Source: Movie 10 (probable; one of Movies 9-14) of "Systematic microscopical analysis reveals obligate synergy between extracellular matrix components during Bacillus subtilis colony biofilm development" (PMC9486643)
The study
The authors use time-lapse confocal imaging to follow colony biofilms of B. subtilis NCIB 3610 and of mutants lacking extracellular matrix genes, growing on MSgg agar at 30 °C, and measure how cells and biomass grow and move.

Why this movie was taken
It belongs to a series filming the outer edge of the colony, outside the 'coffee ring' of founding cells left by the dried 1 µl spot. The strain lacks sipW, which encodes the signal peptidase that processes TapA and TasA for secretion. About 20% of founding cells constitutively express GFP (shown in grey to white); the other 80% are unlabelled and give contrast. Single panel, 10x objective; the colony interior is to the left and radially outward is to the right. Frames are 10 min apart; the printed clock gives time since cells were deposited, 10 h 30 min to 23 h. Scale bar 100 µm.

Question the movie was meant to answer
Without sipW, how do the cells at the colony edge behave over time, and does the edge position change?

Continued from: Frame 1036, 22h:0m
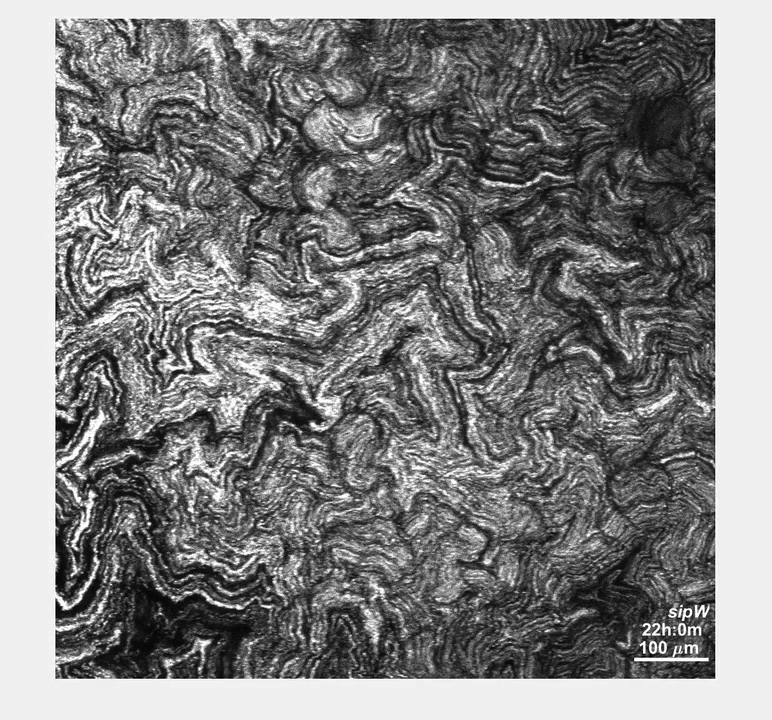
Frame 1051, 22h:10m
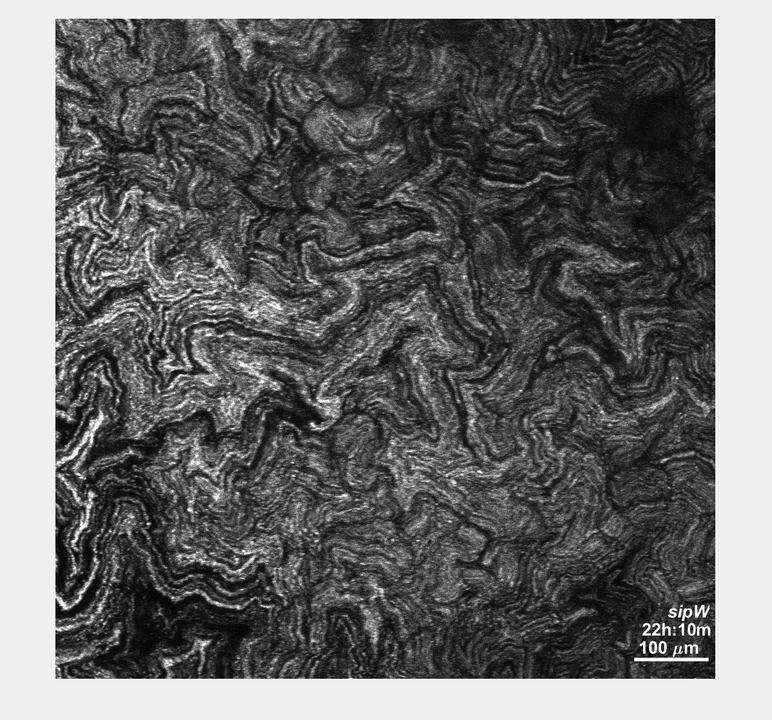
The chained sheet keeps its layout over these 10 minutes. The inner zigzag hairpins, the dark lanes between lineages, the rounded bundles and the outer V folds all hold their shapes and neighbours, so transport remains stalled and any elongation or overriding is too slow to resolve.

GFP signal falls across the whole sheet, too fast for dilution or loss of a stable protein, so a focus or illumination change is likelier. The rounded bundles and the block just outward of mid-field lose more contrast than many inner strands, again compatible with chains stacked at a different height.

The two patches near the old rim darken more than the sheet around them, until their faint striations nearly vanish. The strip of chains between them, and a lobe on the inward flank of the upper patch, also dim out of proportion, so the dark area looks wider. Rounded bundles elsewhere share such extra loss, so a focal shift could account for it, and one step cannot show that the patches grew or that cells died. Without SipW, the strands remain aligned, with no visible dispersal.

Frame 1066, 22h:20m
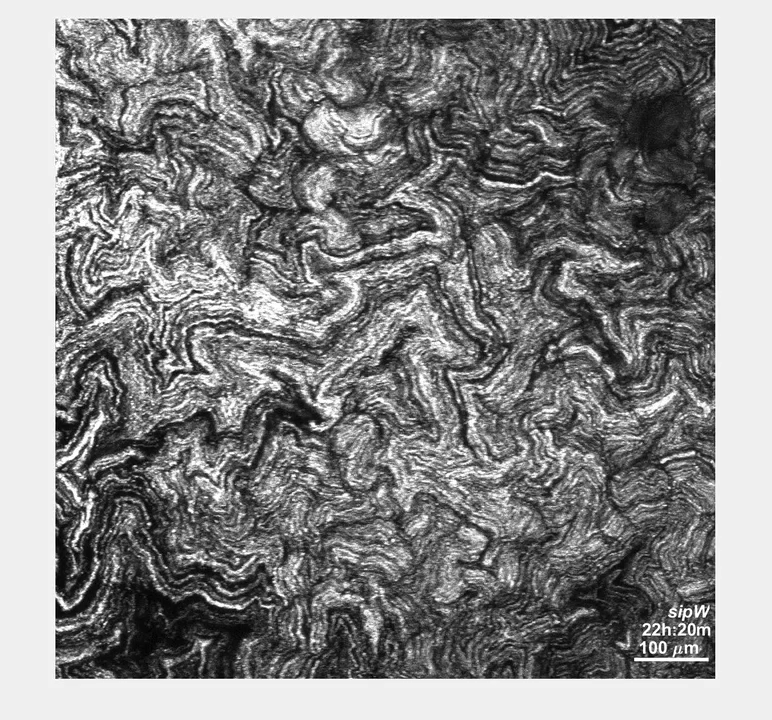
The chained sheet keeps its layout for another 10 minutes. The stacked rounded bundles, the long hairpin beside them, the V folds and the dark lanes between lineages all hold their shapes and neighbours, so transport remains stalled and any elongation or overriding is too slow to resolve.

GFP signal rebounds across the whole sheet, too fast for new synthesis, so the previous drop was not a loss of protein or cells. The rounded bundles brighten especially strongly, again compatible with chains stacked at a different height.

The patches near the old rim rise with the rest but stay dark relative to it: the upper one is still at about 40% of the surrounding brightness and the lower one at about two thirds. Faint striations return, most clearly in the lower one, so aligned chains are still there, probably covered or out of focus. The lobe on the inward flank of the upper patch stays dim through the rebound, darker than at 22 h, so the widening seen at 22 h 10 min was not only general dimming. Some cell death inside the patches cannot be excluded. Without SipW, the bundles stay cohesive, with no visible dispersal.

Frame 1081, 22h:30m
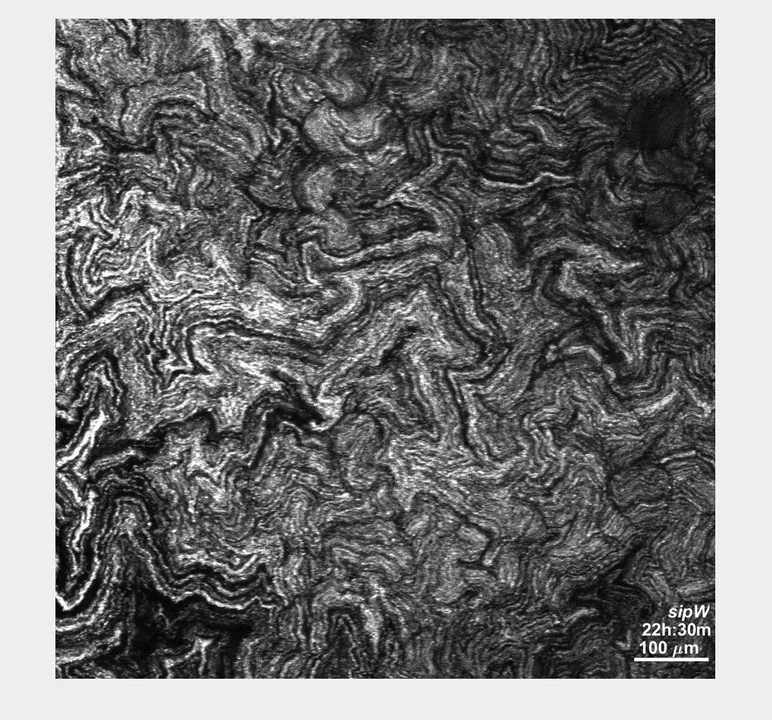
The chained sheet keeps its layout for another 10 minutes. The rounded bundles, the long hairpin beside them, the V folds and the dark lanes between lineages hold their shapes and neighbours, so transport remains stalled and any elongation or overriding is too slow to resolve.

GFP signal falls again, too fast for dilution or loss of a stable protein, so focus or illumination is the likelier cause. The loss is graded across the sheet: chains nearest the colony interior keep about 85% of their signal and the outer sheet about 70%, with rounded bundles standing out only weakly. That fits a slightly tilted surface, or uneven illumination, better than bundles changing on their own, so this step adds little on height.

The patches near the old rim, and the dim lobe on the inward flank of the upper one, stay dark. Their contrast with the surrounding chains eases slightly, as it has at other swings of this kind, so this step shows neither growth nor recovery. Faint striations persist, so covered or out-of-focus chains remain more likely than wholesale cell loss. Without SipW, the strands remain aligned, with no visible dispersal.

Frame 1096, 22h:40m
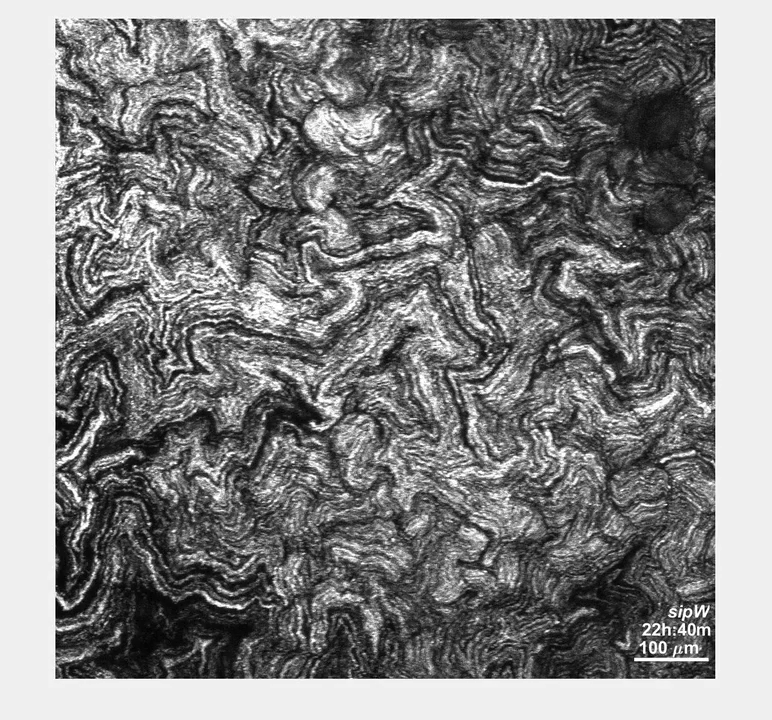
The chained sheet keeps its layout for another 10 minutes. The rounded bundles, the long hairpin beside them, the V folds and the dark lanes between lineages hold their shapes and neighbours, so transport remains stalled and any elongation or overriding is too slow to resolve.

GFP signal rebounds, too fast for new synthesis, so the drop at 22 h 30 min was not a loss of cells or protein. The rounded bundles and much of the mid and outer sheet recover strongly, while the innermost chains, which had dimmed least, change little. This mirrors the previous step and again fits chains lying at different heights or a slightly tilted surface.

The patches near the old rim barely share the rebound and so stand out more strongly. They are also larger and darker than at the comparable bright moment 20 minutes earlier: the strip between them and the lobe on the inward flank of the upper patch have both fallen to about 60% of the surrounding brightness. The dimming is therefore local, persistent and slowly spreading; chains there are probably covered or out of focus, though some cell death remains possible. Without SipW, the bundles stay cohesive, with no visible dispersal.

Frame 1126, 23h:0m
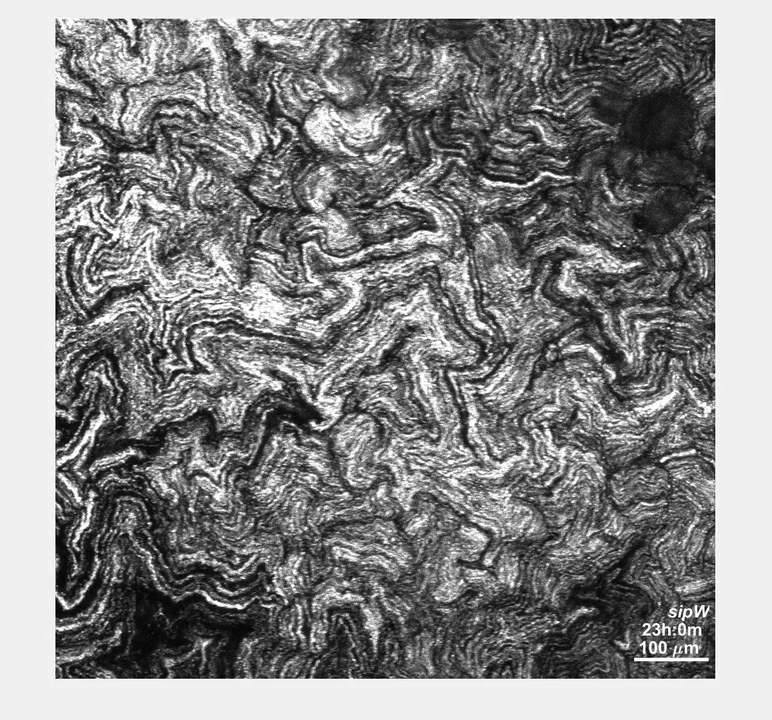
The chained sheet ends the movie essentially locked in place. The inner zigzag hairpins, the dark lanes between lineages, the nested arcs and the rounded bundles keep their shapes and neighbours for 20 minutes, so transport remains stalled and any elongation or overriding is too slow to resolve. GFP signal in the mid and outer sheet dips by 22 h 50 min and returns by 23 h without any change in layout, again pointing to focus or illumination.

The dark area near the old rim keeps spreading. The strip between the two patches, which has dimmed progressively since about 22 h, is now at little more than half the surrounding brightness, as is the lobe on the inward flank of the upper patch, so the patches are merging into one dim region. Faint striations persist in the strip. Covering or lifting of chains would explain this; gradual local death or loss of GFP remains possible.

Overall, cells without SipW drove the edge out of view by about 14 h 10 min, then folded and probably stacked, staying aligned with no visible dispersal. The edge's later position is unknown.

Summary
Cells without SipW grow as chains that divide without separating, so elongation spread through a broad band pushes the sheet outward and also bends it. At 10 h 30 min, GFP-labelled lineages already form parallel, folded strands behind a lobed rim. The edge, averaged along its length, then advances at about 4 µm/min until 12 h 10 min and about 3.7 µm/min until 13 h 20 min, still moving at about 3.5 µm/min when it reaches the limit of the field. It has left along most of its length by about 14 h 10 min.

Behind it, transport fades from the interior outward. By 16 h 40 min the inner folds no longer move out while outer chains still advance and buckle, and by about 18 h 30 min outward movement across the visible sheet has essentially stalled. Discrete striated blocks, probably chains pushed over their neighbours, appear in the inner sheet from about 15 h 40 min and in the outer half from about 17 h 10 min. After about 20 h the inner sheet is mechanically quiet, with slow rearrangement farther out until about 22 h. Rapid whole-field GFP swings reflect focus or illumination, but one area near the old rim dims steadily and spreads until 23 h. Bundles stay aligned, with no visible dispersal.

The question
The movie answers this partly. The edge clearly moves: the labelled front lies about 160 µm into the field at 10 h 30 min, 570 µm at 12 h 10 min and 790 µm at 13 h 20 min, then leaves by about 14 h 10 min. SipW is therefore not needed for early expansion. Cell behaviour is also clear: cohesive chains advance, fold (16 h 40 min), probably stack (17 h 40 min), and hold their arrangement to 23 h. The later edge position is unknown. Stalled chains suggest that the visible region stopped feeding expansion, but cells beyond it could still advance. A *tapA* mutant filmed the same way advances as a similar folded sheet, at about 3.5 µm/min to 13 h 10 min. Without a wild-type edge for comparison, any SipW-dependent difference cannot be judged; in other work, *tasA* mutants still form bundles and loops, but smaller and more folded ones, and colony expansion is reduced [PMC4403855].

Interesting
1. Striated blocks with sharp borders and their own chain direction appear first in the inner sheet and later farther out. Chains may escape compression by stacking as bundles once in-plane folding is exhausted; multilayers form at buckled regions in other chaining *B. subtilis* biofilms [PMC6533293]. I am fairly confident, because blocks and surrounding strands changed brightness in opposite directions around 20 h 10–20 min. Z-stacks, or changing agar stiffness or friction, would test it.

2. One block of a fan-like cluster near the old rim dims from about 20 h 20 min and is persistently dark by about 21 h 20 min. A second block follows, and by 23 h the strip between them and a lobe on the inward flank have dimmed too. Chains there may be lifted out of focus, covered by unlabelled cells, or dying. Confidence in the local, spreading change is high, in its cause low. A dead-cell dye with z-stacks, plus a second label on the unlabelled cells, would separate these.

3. Early on, speed rises with distance outward, and the inner sheet quiets first. Growth may withdraw toward the edge as nutrients deplete. Confidence is moderate, since out-of-plane growth could mimic this. A growth-rate reporter, or nutrient addition under the inner sheet, would test it.

